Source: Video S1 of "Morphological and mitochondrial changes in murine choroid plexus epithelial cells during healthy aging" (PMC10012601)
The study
The authors examine the structure and function of choroid plexus epithelial cells, including their mitochondria, in healthy C57BL/6 mice from young adulthood to 2 years of age, using electron microscopy, immunostaining, expression assays and live two-photon imaging.

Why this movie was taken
It is the young adult example for the live imaging of mitochondria; a companion movie shows aged tissue. A whole choroid plexus explant from a mouse 3-4 months old, with no drug treatment described, was incubated with MitoTracker Red CMXRos (100 nM, 30 min), which labels mitochondria (shown in grey/white), and imaged by two-photon microscopy in artificial CSF at room temperature. There is one panel showing several epithelial cells. The printed clock runs from 0.0 to 382.2 s over 22 frames, about 18.2 s apart. Z-stacks were recorded (0.3 µm steps, 10.2 µm depth); whether this movie is a single plane or a projection is not stated. Scale bar 5 µm.

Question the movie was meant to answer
How, if at all, do mitochondria move within young adult choroid plexus epithelial cells over several minutes?

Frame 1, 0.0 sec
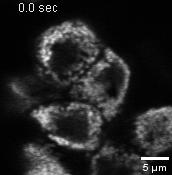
The choroid plexus epithelium is a single cell layer that secretes cerebrospinal fluid. Its cells drive ions, with water following, from the blood side to the ventricle, largely through Na⁺/K⁺-ATPase on the apical membrane. That constant pumping consumes ATP, and these cells are known to be rich in mitochondria. In other cells, mitochondria travel along microtubules on kinesin and dynein, or are held by cytoskeletal anchors. The experiment asks which behaviour dominates in young adult cells over about six minutes; room temperature probably slows any motor-driven transport.

At the start, mitochondria pack the cytoplasm around unlabelled central regions, most likely nuclei, in at least three neighbouring cells. Because MitoTracker CMXRos loads according to membrane potential, this labelling suggests the organelles were energised during incubation, though the dye is then largely retained and cannot track potential closely afterwards. In the enlarged cell, roughly 11 µm across, mitochondria appear as short grains and rods, densest along one side of the nucleus and sparser, almost individually resolved, toward its neighbours. That asymmetry may reflect apical–basal polarity, but no membrane marker confirms it. The cell without a clear nuclear void is probably cut above or below its nucleus. Movement cannot yet be judged.

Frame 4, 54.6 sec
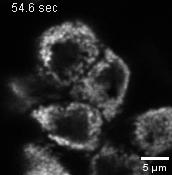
Over this first minute, the mitochondria mostly hold their places, which points to an anchored or crowded population rather than one in long-range transit. In the uppermost cell, the dense mass beside the nucleus, the slender rod along the opposite nuclear edge and the cluster facing the neighbouring cell all stay recognisable through 54.6 s. Motor-driven mitochondria in other cells often travel at roughly 0.1–1 µm/s, so even a slow sustained run would have covered about 5 µm, half this cell's width. Nothing of that kind is traceable, although a brief run between 18 s samples could be missed.

The grains in the sparser cytoplasm change slightly in outline and spacing. That may be submicron jostling, but focus and sharpness vary by a similar amount, so I would not call it transport, fission or fusion. Cytoskeletal tethering, dense packing and cooling to room temperature could each explain the stillness, and the cells' own outlines and nuclear positions also remain steady.

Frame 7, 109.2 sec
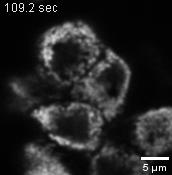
Nearly two minutes in, the mitochondria still keep their neighbourhoods, and the clearest change is in the packed cluster beside the uppermost nucleus. Its brightest grain, at the lower end, dims by about 13% between 72.8 and 91.0 s and stays dimmer at 109.2 s, so the cluster now reads as a more even ring. The unlabelled pocket separating it from the mass above was already there at 0.0 s and does not deepen, so the network is not loosening. One mitochondrion tilting or sinking slightly out of the optical section would explain the dimming. I would not call it depolarisation, because this dye is largely retained in mitochondria after their potential falls (PMC11083894), nor fission, because nothing separates.

The unlabelled nuclear regions of the neighbouring cells widen a little together at 72.8 s and largely narrow again by 109.2 s. Separate cells would hardly move their mitochondria in step, so a small change of focal depth is likelier. A thin curved strand at the lower nuclear edge, already visible at 36.4 s, and the rod along that edge stay put. Most of the cells also shift together by about 0.1–0.2 µm, pointing to tissue or stage drift, not transport.

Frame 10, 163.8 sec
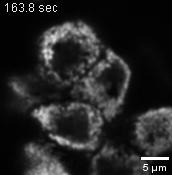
By nearly three minutes, the mitochondria are still keeping their positions. The ringed cluster beside the uppermost nucleus remains compact, labelled material still links it to the mass above, and the curved rod at the lower nuclear edge keeps its place and bend throughout. Even the small unlabelled pockets within the dense band largely persist. They are probably occupied by vesicles, lysosomes or other organelles, and their persistence argues against vigorous mixing of the cytoplasm.

What does change is shared by separate cells. The nuclear regions of the uppermost, adjoining and lower cells narrow slightly by 145.6 s, then widen together at 163.8 s, while the blurred tissue beside them brightens. Such a reversible, simultaneous change is best read as the focal depth shifting through unmoving cells, not as mitochondria leaving the nucleus.

A settled population could still serve ion pumping: ATP diffuses several micrometres within seconds, so in cells this small mitochondria need not travel to supply the membrane. The rods show no obvious swelling or fragmentation, so visible imaging damage is an unlikely cause of the stillness; cooling remains possible.

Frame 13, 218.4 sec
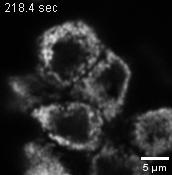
The mitochondria remain confined, although the optical section through them is probably moving. Labelled grains thin over the nuclear regions of the uppermost and adjoining cells, and the centre of the far cell dims too, while the uppermost cell's outer rim and the blurred tissue beside the group brighten. Cells that do not touch change in step, and total mitochondrial signal falls by only about 3%, so focal drift explains this better than mitochondria withdrawing from nuclei or the dye bleaching.

Within that drift, the ringed cluster keeps its arrangement around a submicron unlabelled pocket, and local patterns from 182.0 to 236.6 s shift by a median of only about 0.04 µm. By rough estimate, a mitochondrion-sized particle diffusing freely, even in cytoplasm 100 times as viscous as water, would wander 1–2 µm in that time. Crowding or cytoskeletal tethering therefore probably holds these organelles, beyond simply a lack of motor-driven runs. The ring could be one looped mitochondrion or several around a vesicle; this resolution cannot say.

The curved rod and the grains beyond it keep their spacing, with no join or split. Mitochondria also stay in register across the narrow unlabelled seam with the neighbouring cell, probably their lateral border, so neither cell visibly slides or reshapes.

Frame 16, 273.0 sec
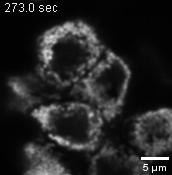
The mitochondria stay confined over another 55 s, and where they do so begins to bear on tethering versus crowding. In the uppermost cell, the slender rod at the lower nuclear edge lies in thinly labelled cytoplasm, yet holds its position and bend. Dense packing like that in the cluster is therefore probably not needed for stillness. The argument is weaker than it first looks, because a faint strand below the rod and an arc of grains toward the outer border are now clearer than in the first minutes, so the rod has close neighbours just outside the earlier plane. Cytoskeletal or ER contacts may hold it, though unlabelled organelles or a stiff cytoplasm could confine it too.

Those grains come into view while the nuclear regions continue to clear slowly in several cells, which again fits focal drift better than arrival or withdrawal of mitochondria. The grains facing the neighbouring cell keep their order, but two of them look more like one short oblique rod by 254.8 and 273.0 s. The change is submicron and coincides with softer focus at 254.8 s, so I would not call it fusion. The lower cell also retains its thick mitochondrial strip beneath the nucleus and the clump at its tapered corner, so confinement is not peculiar to one cell.

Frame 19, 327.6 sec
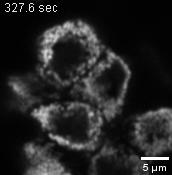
The mitochondria keep the same arrangement for another 55 s, so confinement now spans about five and a half minutes. In the uppermost cell, the ringed cluster, the bent rod and the grains facing the neighbour all hold their places. A net shift below roughly 0.5 µm over that time means a sustained drift under about 2 nm/s, some tens to hundreds of times slower than typical motor-driven runs, although brief out-and-back excursions could still be missed. The slow clearing of the nuclear regions in several cells nearly levels off here, as expected if the focal plane is settling; a bulk withdrawal of mitochondria would have to stop in all of these cells at once.

The short oblique rod I suspected among those grains neither lengthens nor moves, so nothing supports fusion; a small body nearby looks slightly pinched at 327.6 s, but that is too close to the resolution limit to call fission. In the neighbouring cell, a thin mitochondrial strip stays pressed between the nucleus and the outer cell border. Sliding along such an evenly labelled strip would be hard to see, so its stillness is weaker evidence than the rod's.

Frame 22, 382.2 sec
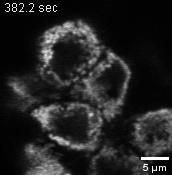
The mitochondria finish the six minutes essentially where they began, so these young adult cells appear to hold their mitochondria in place rather than redistribute them on this timescale. In the uppermost cell, the bent rod and the grains facing the neighbour keep their positions through 382.2 s, as do the thick strip and corner clump in the lower cell. The short oblique rod and the pinched body show no lasting join or split, so neither fusion nor fission is supported.

The ringed cluster looks more granular at the end, but the whole frame is sharper and noisier, so this is not fragmentation. If the earlier frames were smoothed over time, quick jitter would be underestimated.

Stationary does not mean inactive: anchored mitochondria could still respire and supply ion pumps, which this retained dye cannot report. Tethering remains probable but untested, cooling could contribute, and any age difference needs the companion movie.

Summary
Choroid plexus epithelial cells secrete cerebrospinal fluid by moving ions, with water following, a process known to demand much ATP. Here their MitoTracker-labelled mitochondria crowd around unlabelled regions, most likely nuclei, in several cells at 0.0 s. The labelling suggests they were energised during loading, but the dye is retained even after potential is lost (PMC11083894) and does not report later activity.

Over 382.2 s the mitochondria largely kept their places. In the uppermost cell, the dense band and the bent rod at the nuclear edge remained recognisable at 109.2, 218.4, 273.0 and 382.2 s, as did the lower cell's thick strip and corner clump. After correction for a shared drift of about 0.1–0.2 µm, local mitochondrial patterns shifted by a median of about 0.16 µm between 18.2 and 364.0 s.

The main change was slow and shared: grains thinned over the nuclear regions in several cells, mostly between about 146 and 290 s, while the uppermost cell's outer rim and the blurred neighbouring tissue brightened. Total signal fell only about 3%. Slow focal drift is the likeliest cause. Crowding, tethering and cooling could each explain the general stillness.

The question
Mitochondria in these young adult cells showed little net movement over about six minutes: I saw no traceable long-range run and no convincing fusion or fission. Comparing 0.0, 109.2, 218.4 and 382.2 s shows this best, especially the bent rod and the lower cell's strip.

The movie answers the question partly. It supports a mainly stationary population, but 18 s sampling could miss brief excursions, dense regions hide individual organelles, and apparent focal drift obscures submicron or axial motion. Room temperature may suppress transport. In the aged companion movie, local patterns shifted about twice as far (median about 0.38 µm) and lost more of their likeness, so larger rearrangement is detectable in such recordings. One movie of each age, each open to focal change, cannot establish an age effect or why mitochondria stay put.

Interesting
1. Mitochondria are unevenly distributed around nuclei: the uppermost cell's densest band faces away from its visible neighbours, whereas the adjoining cell has only a thin strip on its outer side. This could reflect polarity, or simply different section angles. I am confident of the pattern, not its cause; apical and basolateral markers with full 3D stacks would test it.

2. The nuclear regions clear gradually in the uppermost, adjoining and lower cells, from about 14 to 18 µm² in the adjoining cell, while the far cell's centre also darkens. Mitochondria could be withdrawing, but the cells change in step and briefly reverse together before 146 s, which favours focal drift. I am sure of the change and fairly sure of its cause; a nuclear dye and drift-corrected stacks would settle it.

3. The bent rod stays at its nuclear edge in thinly labelled cytoplasm, which may mean tethering to cytoskeleton or ER. A faint strand and an arc of grains become clearer beside it from about 180 s, so it is less isolated than it first seems. My confidence in tethering is low. Faster imaging at 37 °C, with ER or microtubule labels and separate actin or microtubule disruption, would test it.

